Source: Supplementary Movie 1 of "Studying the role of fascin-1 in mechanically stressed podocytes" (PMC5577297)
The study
The authors culture conditionally immortalized mouse podocytes (kidney glomerulus cells), with or without cyclic mechanical stretch, and test what the actin-bundling protein fascin-1 and its phosphorylation at serine 39 do in them. Phosphorylation at this site was already known to regulate actin bundling by fascin-1.

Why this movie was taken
It is part of a comparison of podocytes transfected with wild-type, non-phosphorylatable (S39A) or phosphomimetic (S39D) fascin-1. According to the supplement, this movie shows the S39A form, tagged with eGFP; the cell is not stretched. The single grey channel is eGFP fluorescence, so brightness reports where the tagged fascin-1 is. Live cells on collagen IV-coated cover slips at 37 °C, widefield epifluorescence microscope, one panel. One picture every 30 s for 45 min; the file has 235 frames but only about 90 distinct ones, so pictures are repeated. No clock or scale bar is seen in the frames supplied; scale not given.

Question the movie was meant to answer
Does a podocyte expressing S39A fascin-1 form filopodia without stretch, and how does its edge behave over time?

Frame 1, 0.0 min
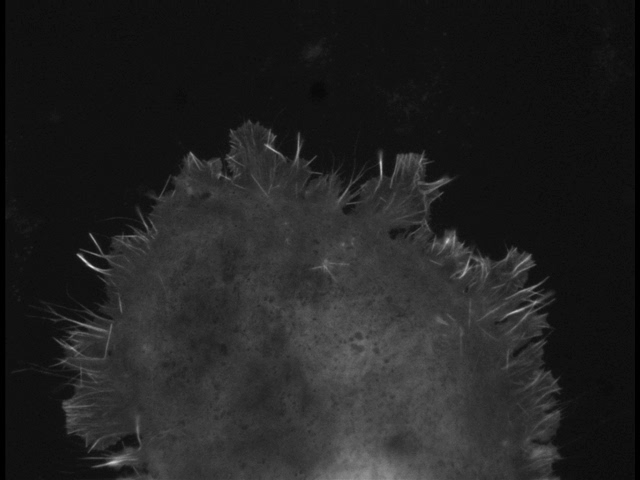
This is the spread margin of a podocyte, the cell whose interdigitating foot processes help form the kidney's filtration barrier and must withstand capillary pressure. In culture it has no true foot processes, but its edge still runs on actin: branched networks push out lamellipodia, while parallel filaments cross-linked by fascin-1 form stiff bundles that support filopodia and microspikes. In other cells, phosphorylation at serine 39, classically by protein kinase C, weakens fascin's grip on actin. S39A cannot be phosphorylated there, so it should stay bundling-competent; the movie tests whether it supports filopodia without stretch and whether the edge can still remodel.

The cell already carries many filopodia. S39A fascin-1 concentrates in fine spikes projecting beyond the edge and in ribs embedded within fan-shaped lamellipodial lobes, separated by clefts, around the whole visible margin. Some spikes on the left flank curve, so they are probably not held to the collagen along their length. Much of the protein remains diffuse in the cell body, a likely exchangeable pool, though thicker cytoplasm also looks brighter in widefield; small dark spots are probably vesicles excluding it. A star of bundles inside the margin suggests filaments gathered at one focus, possibly on the dorsal surface. One frame cannot show which protrusions are growing or retracting.

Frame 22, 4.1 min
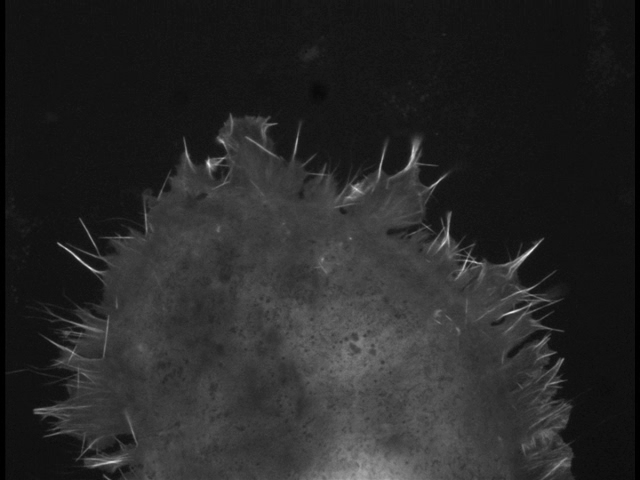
The podocyte is converting parts of its lamellipodial edge into spikes, so S39A fascin-1 bundles remain mobile and can regroup within minutes. In the square lobe at the upper right, separate parallel ribs gather within about 1.5 min into one bright, tapering spike that then persists. The neighbouring right-hand lobe follows more slowly, its ribs converging into a pointed cone that reaches farther out, and the lower-left fan also sharpens. Probably the membrane veil between ribs withdraws as branched actin stops growing, and adjacent bundles zip together, with fascin cross-linking them; simple overlap of ribs would also raise brightness.

The curved left-flank spike straightens and reaches outward, consistent with a stiff bundle still elongating at its tip. Bright, crossed bundles gather in two upper clefts, probably as the edge folds into ruffles. Meanwhile the inner star loses most of its rays, so bundles without phosphorylatable serine 39 can still disassemble or disperse, though tilting out of focus could contribute. The margin as a whole neither advances nor retreats much.

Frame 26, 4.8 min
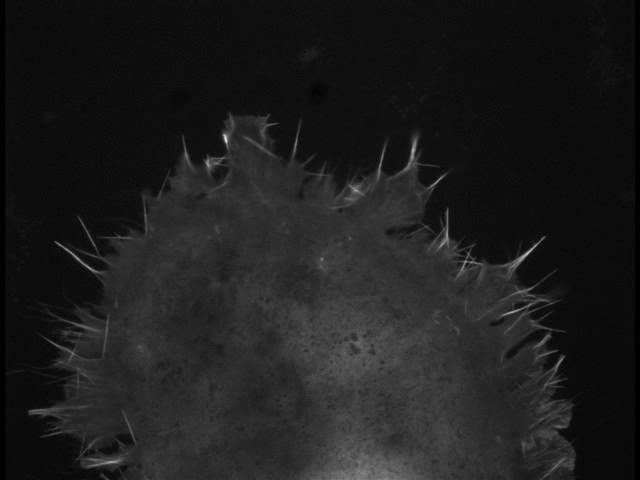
In about half a minute the podocyte mostly keeps its filopodia, while S39A fascin-1 shifts locally at the edge. The clearest change is on the left side of the topmost lobe, where a small bulge of membrane pulls in and a compact, very bright streak appears along the side. The edge is probably folding or retracting there, packing existing bundles together or turning them upright, since this is fast for new bundle assembly. The whole picture darkens, background included, so the dimmer cell body does not mean fascin-1 has been lost.

On the left, the tip of the lower fan and the formerly curved spike reach slightly farther out, consistent with continued actin addition at their tips. The two-pronged spike on the upper-right lobe narrows toward a single shaft, supporting the idea that neighbouring bundles zip together, although a tilt could look similar. At the lower right, a smooth lamellipodial rim bulges outward slightly, so sheet-like protrusion continues beside the spikes.

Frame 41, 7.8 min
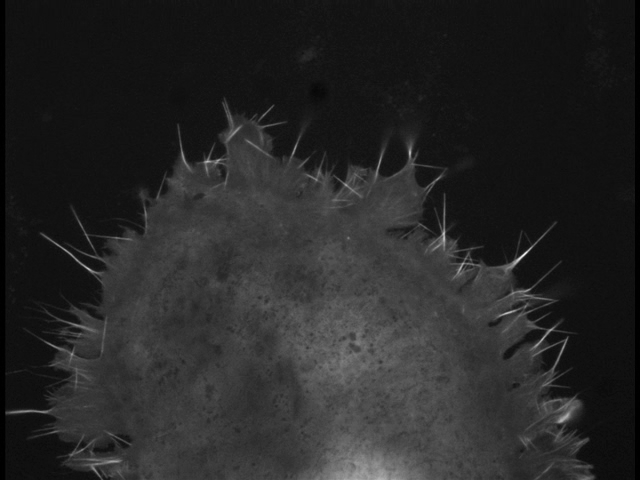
S39A fascin-1 filopodia are now elongating all around the podocyte, so the non-phosphorylatable form supports sustained protrusion without stretch. The lower-left spike lengthens steadily until it reaches the edge of view as a single shaft, while the long spikes on both flanks extend more modestly from nearly fixed bases. This fits actin addition at their tips outpacing retrograde flow, with fascin-1 probably stiffening the new shafts. The topmost lobe sends up another spike as its flat front rounds, so spikes can grow while the membrane between them draws in.

At the lower right, the smooth lamellipodial rim does not keep spreading: from about 6 min it folds into a bright, blurred ruffle, while the edge below it breaks into points. Poor adhesion probably lets the sheet lift. Several upper spikes stay sharp at the base but blur toward their tips, suggesting that they rise off the collagen. The inner star disappears while the vesicles beside it stay in view, so its bundles probably came apart or dispersed.

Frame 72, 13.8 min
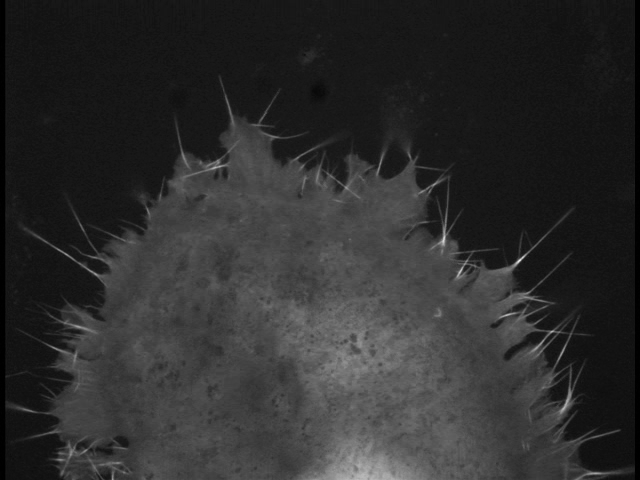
The podocyte is shifting further from sheets to spikes, with S39A fascin-1 bundles apparently surviving the collapse of the membrane around them. The lower-right ruffle contracts within about 2 min into a dense knot, then draws out into a narrow spiky cluster; its folding probably packs existing filaments close enough for fascin-1 to cross-link them. Just below, the broken edge sends out a long spike by about 11 min.

Elsewhere, the filopodia on the topmost lobe and both flanks lengthen while their bases barely move. Rearward flow can now be seen in the topmost-lobe and right-flank shafts: bright and dim marks within them drift toward the cell at about a quarter of the speed at which the tips advance. Assembly at the tips must therefore supply both the growth and the backward-moving bundle. The bright streak within the topmost lobe disappears, and the lower-left spike dims and frays, suggesting that bundles can still loosen, although tilting could contribute. An upper spike swings sideways, as expected if it is not anchored along its length.

Over the cell body, a tiny curved fold appears at about 13 min, perhaps a dorsal ruffle.

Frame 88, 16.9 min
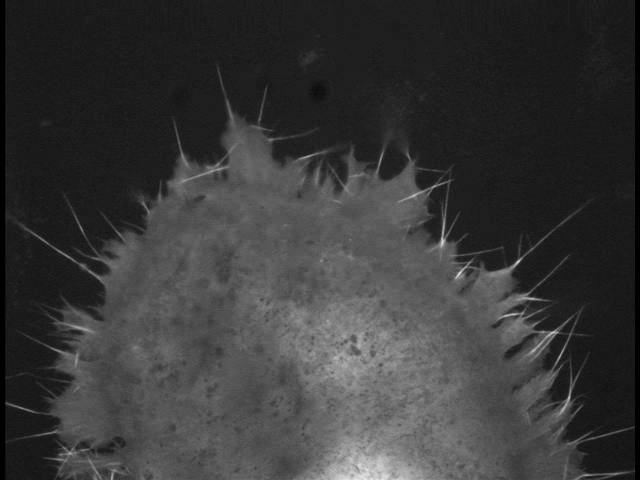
The podocyte holds its overall shape while its longest S39A fascin-1 filopodia keep growing, so these bundles still allow tip assembly after a quarter of an hour. The long spikes at the tip of the topmost lobe and on the flanks reach farther out from almost fixed bases. Growth is no longer general, though: the spike left of the topmost lobe and the next long spike below the longest one on the right flank passed their greatest length at about 13 min and are now shortening slightly. Each tip therefore seems to switch on its own schedule. Spikes beside the topmost lobe and on the upper left flank swing toward upright, as expected for stiff shafts that are free to pivot.

The small lobe in the upper cleft narrows to a point, another sheet-to-spike conversion. On the upper-right lobe, one bundle now runs farther back over the cell, as expected if rearward flow carries its inner end inward. The lower-left spike looks sharp and single again, so its earlier fraying was probably mostly tilt, not loosening.

Over the cell body, the tiny curved fold shrinks and vanishes within about 2 min, perhaps a closing dorsal ruffle.

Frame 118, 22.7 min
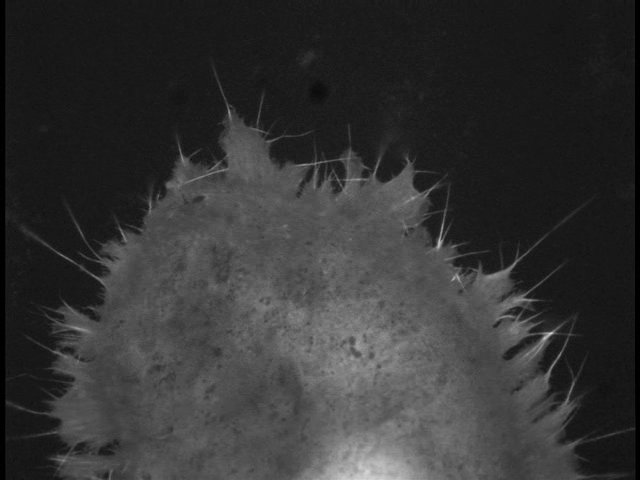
The podocyte's longest filopodia stop growing: those on the right flank and topmost lobe gain only a little until about 20–21 min and then hold their reach. Marks within these shafts still drift rearward, so this is a treadmill in which tip assembly now about balances flow, rather than a frozen bundle. Others shorten, including the spike left of the topmost lobe and one on the upper right flank, although tilt could contribute. S39A fascin-1 therefore allows long-lived filopodia without locking every one in an extending state.

On the upper right flank, two nearly straight bundles fold from about 19 min into a small kinked knot that is still there at the end. Buckling under pull or compression from a retracting edge is likely, showing that these bundles can bend sharply. Just above, a splayed group narrows toward one main shaft, again suggesting zipping.

The small lobe in the upper cleft, pointed earlier, rounds out again by about 21 min. Its upright spike nevertheless begins to lengthen at about 20 min, so one tip can start growing while its neighbours stall. At the lower left, crossed bundles give way to a flatter, ribbed fan, perhaps a ruffle settling down.

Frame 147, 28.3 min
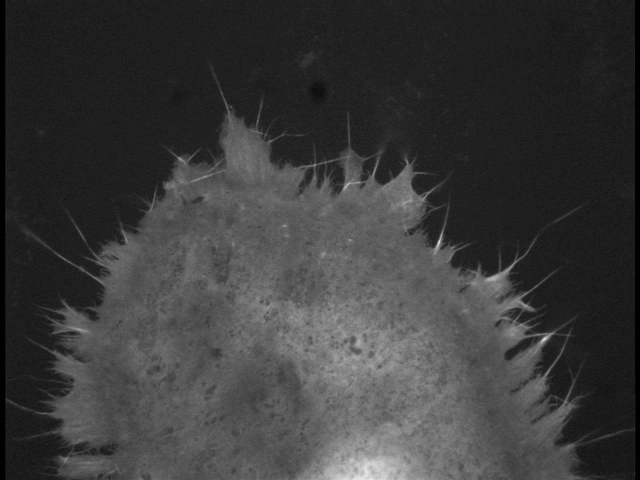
The podocyte's filopodia now turn over individually: some keep their reach, several shorten and at least one grows. The upright spike on the small lobe in the upper cleft lengthens clearly until about 25 min, at roughly the speed of the early growth elsewhere, then stops. The side spike of the topmost lobe and several near the cleft shorten. Crossed bundles there also thin out, through disassembly, retraction or tilting.

The longest spike on the upper right flank changes from nearly straight to clearly bent from about 26 min, with its tip drawn in. The bend forms at a stretch of shaft where S39A fascin-1 had already become sparse by about 20–23 min and has since dimmed further, so local weakening is a good candidate; sideways force or compression would supply the load. In neuronal growth cones, filopodia bend mainly where fascin-linked bundle gives way to cofilin-covered filaments [PMC9068697], but nothing here reports cofilin.

The spike left of the topmost lobe shortens and swings outward again, so it still pivots. The kinked knot on the right flank fades at about 25–26 min; its bundles probably came apart or merged into the edge. Deeper in the cell, a mottled dark patch sharpens, perhaps from organelles excluding fascin-1 or a small focus change.

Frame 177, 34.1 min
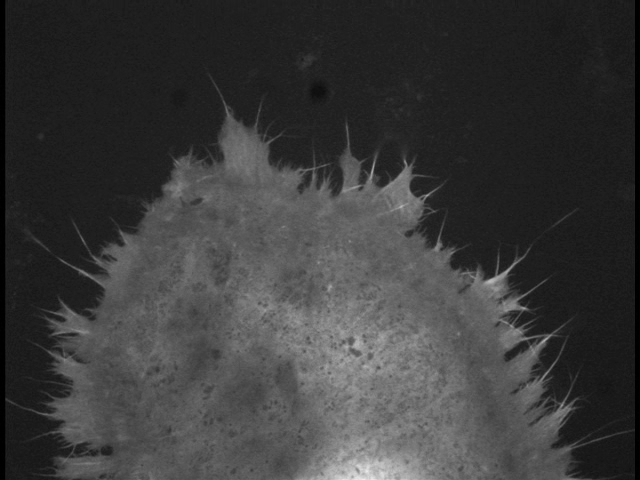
The podocyte is now tipping from individual filopodial turnover toward slow, widespread shortening. The long spikes on the topmost lobe and right flank draw in at about the same speed as the marks inside their shafts drift rearward. The simplest reading is that tip assembly there has nearly stopped while flow continues, so the bundles are reeled in without falling apart; some tip disassembly could add to it. The upright spike in the upper cleft and side spikes of the topmost lobe also shorten. S39A fascin-1 stabilises the bundles without preventing their retraction.

The crossed bundles left of the topmost lobe largely vanish, so local disassembly or withdrawal into the edge is likely. On the upper right flank, one spike shortens and its bright, thick root shrinks back into the cell, leaving a thinner shaft, as expected if flow carries the dense part inward or its filaments are lost.

At the inner corner of the upper-right lobe, a small dark gap widens until about 31 min and then holds, suggesting that the sheet thins or pulls apart there. The bright rib across the lobe's base is the bundle already lying there, now detached from its spike and farther inside the cell; fainter ribs join it.

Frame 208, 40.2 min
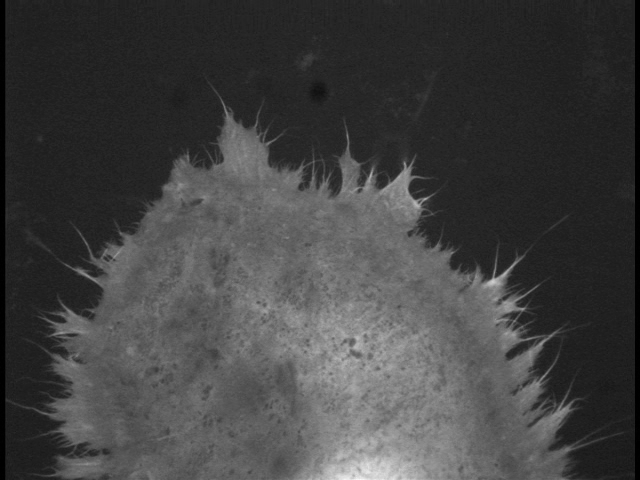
The podocyte continues its slow filopodial shortening without collapsing its edge, with most S39A fascin-1 bundles surviving. The long spikes on the right flank and topmost lobe draw in a little; the upright spike in the upper cleft now nearly holds its length, so its tip is probably still adding some actin. Retraction is stronger locally: the short spike just below the upper-right lobe shrinks toward a thin stub, and the lobe's side spikes also shorten. The longest right-flank spike loses much of its bend as it is drawn in.

Above the upper-right lobe, a very long, faint shaft comes into view within about a minute at 39.5–40 min, in line with the blurred, raised spike at the lobe's tip. Its sudden appearance at full length suggests that a lifted filopodium has come down toward the collagen, rather than grown. These raised spikes may thus be much longer than they look.

The bright rib across that lobe's base fades by the end, after lying there for more than 20 min, and the dark gap beside it narrows. On the upper left flank, small bright bundles appear looped or crossed beside the spike bases, perhaps folding as the edge pulls in.

Over the cell body, a tiny curled fold brightens at about 35–37 min, then stretches out and fades, probably another dorsal ruffle.

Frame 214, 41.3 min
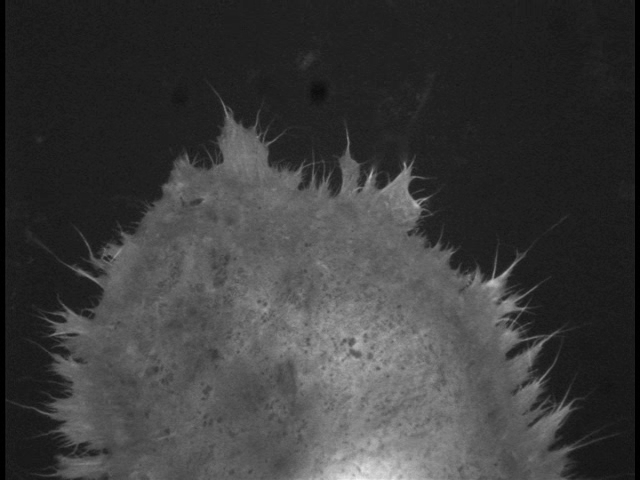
The podocyte barely changes in this minute. Its S39A fascin-1 filopodia keep their positions, with nearly all shafts still recognisable on fixed bases, and the long faint shaft above the upper-right lobe stays in view. The tips of the longest spikes sit at most very slightly further in. This fits the slow retraction already under way, but the whole picture also dims a little, which could hide the thinnest tips. No spike visibly collapses, so bundles that cannot be phosphorylated at serine 39 seem stable over this time, while their slow length changes show only over several minutes. At the very end, the fork between the longest right-flank spike and its short side spike begins to fill in.

Over the cell body, a tiny bright streak stands out by 40.7 min at the same place as the fold that had just faded. It is probably the same dorsal fold or ruffle sharpening again, not a new one, although a short bundle left behind there would look similar.

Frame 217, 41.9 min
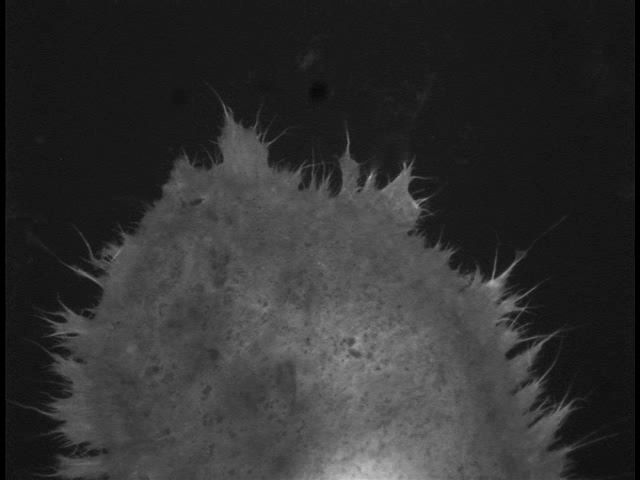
The podocyte sends a small membrane sheet into the fork between its longest right-flank spike and the short side spike beside it. The fork was almost empty a minute earlier and now holds a triangular, moderately bright web. It is probably a veil of lamellipodium, perhaps built by branched actin between the two bundles, so filopodia can still seed sheet growth; membrane sliding along converging shafts is an alternative. The diffuse signal shows S39A fascin-1 in the web without a visible bundle.

Elsewhere the edge does not visibly remodel. Filopodia keep their bases, bends and neighbours on both flanks, the topmost lobe and the upper cleft, and none collapses or starts anew, so their slow shortening is too small to detect over half a minute. The whole picture, background included, darkens abruptly, so neither the shorter-looking lower-left tip nor the dimmer cell body shows that filaments or fascin-1 were lost. The small streak over the cell body becomes fainter, but the darkening prevents a firm reading. The vesicle-like dark spots around it hold their positions.

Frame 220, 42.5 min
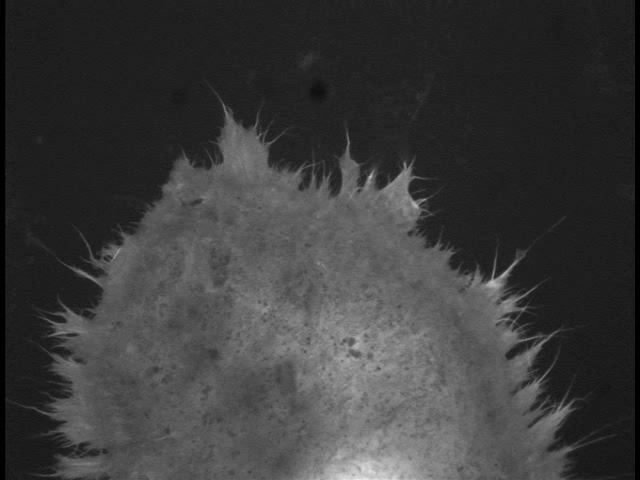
The podocyte keeps the new web in the fork of its longest right-flank spike, which stays filled and even brightens slightly relative to the cell body, so this small sheet is not a flicker. The rest of the edge is essentially unchanged over this half minute. S39A fascin-1 filopodia on both flanks, the topmost lobe and the upper cleft keep their bases, bends and reach, and none visibly starts, branches or collapses. Any imbalance between tip assembly and rearward flow stays too small to see over so short a time; a still outline cannot show whether fascin-1 is exchanging within the bundles.

The whole picture, background included, brightens again, so the brighter cell body does not mean fascin-1 has been gained. The thin lower-left tip is again visible farther out, as expected if only brightness changed. Over the cell body, the small streak is still faintly present, so a lingering dorsal fold or a short bundle both remain possible. The vesicle-like dark spots keep nearly the same arrangement, with no sign of bulk movement in the cytoplasm around them.

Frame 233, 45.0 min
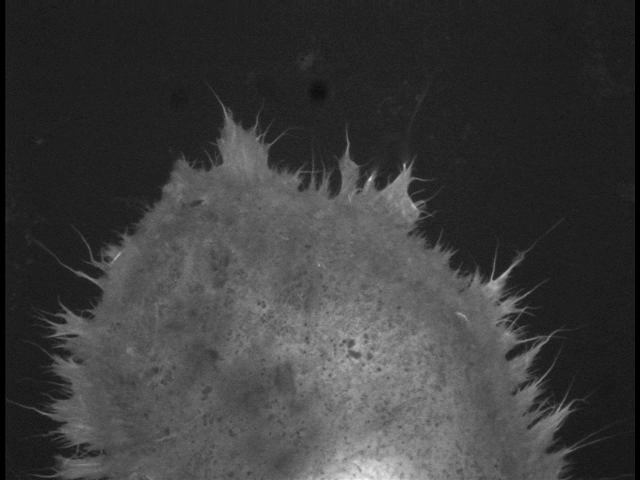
The podocyte ends the movie with its filopodial edge largely intact while a new S39A fascin-1 structure forms over the cell, just inside the right margin. Nothing stands out there at 43.8 min; by 44.6 min a short, bright, curved streak is present, and it lengthens slightly by 45.0 min. Such fast, local appearance probably reflects a small dorsal fold or ruffle, although rapid gathering of existing filaments into a bundle is possible.

The web in the fork of the longest right-flank spike, still filled at about 44 min, shrinks by 45.0 min, so this small sheet lasted only about 3 min. The long spikes on both flanks, the topmost lobe and the upper cleft keep their bases; the longest right-flank tip draws in only slightly, continuing the slow retraction. Fine strands look more tangled in the lower-left cleft, perhaps slack bundles folding, though sharper focus may reveal them better.

In this unstretched cell, S39A fascin-1 is thus compatible with long-lived filopodia that still grow, bend and retract; its specific effect needs the wild-type and S39D comparison.

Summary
The podocyte edge combines sheet-like lamellipodia, probably driven by branched actin, with filopodia whose parallel filaments fascin-1 can bundle. At 0 min, S39A fascin-1 marks short spikes and ribs inside fan-shaped lobes. By about 8 min, many ribs have gathered into separate spikes as membrane between them drew in, probably through bundle zipping and loss of sheet protrusion. Filopodia then lengthen from nearly fixed bases, but not in step: some peak at about 13 min, the longest at about 20–21 min, and one in the upper cleft grows from 20 to 25 min. Marks inside the topmost-lobe and right-flank shafts drift rearward throughout, at about a quarter of the early tip speed, so tip assembly first far exceeds flow. From about 28 min many spikes shorten at roughly the speed of that drift, as expected if tip assembly nearly stops while flow continues. Many long spikes still survive to 45 min. Sheets can return: the small lobe in the upper cleft rounds out again by about 21 min, and a web fills a spike fork at about 41–44 min. The main margin neither advances nor collapses.

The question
Partly answered. This unstretched podocyte clearly carries filopodia containing S39A fascin-1 at 0 min, and new or longer ones are seen by 7.8 min. Its edge shifts from lobed sheets to spikes, which lengthen, reach an uneven plateau around 20–28 min and slowly shorten to the end. Stretch and phosphorylation of the tagged protein at serine 39 are therefore not needed for filopodia to be present or to turn over in this cell. However, it may also contain its own phosphorylatable fascin-1, and this is one cell. Whether S39A changes filopodial number, length or lifetime requires comparison with wild-type and S39D, preferably in fascin-depleted cells.

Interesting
1. The rapid early sheet-to-spike shift happens around much of the margin, so a shared signal, such as falling Rac or Arp2/3 activity, may drive it. The shift is clear; its cause is not, and illumination or handling could contribute. Rac biosensors, Arp2/3 inhibition and lower light doses would test this.

2. The longest upper right-flank filopodium stays nearly straight until about 25 min, bends most at about 28 min and has largely straightened by 42–45 min. The bend forms at a stretch already poor in S39A fascin-1, so a weak point in the bundle is likely; in growth cones, filopodia bend mainly at the transition from cofilin-rich to fascin-rich bundle [PMC9068697]. The match in position is clear; that the gap causes the bend is a guess. Cofilin, actin and adhesion markers, plus laser cutting, could test it.

3. Small structures recur over the cell: an early star, a curved fold at about 13–16 min, a curled fold that brightens at 35–37 min and lingers faintly at the same place, and a curved streak at 44.6–45.0 min. They may be ruffles, perhaps linked to macropinocytosis, or transient bundles. I am moderately confident most are brief and unsure what they are. Membrane and actin labels in fast confocal stacks, with dextran uptake, would help.

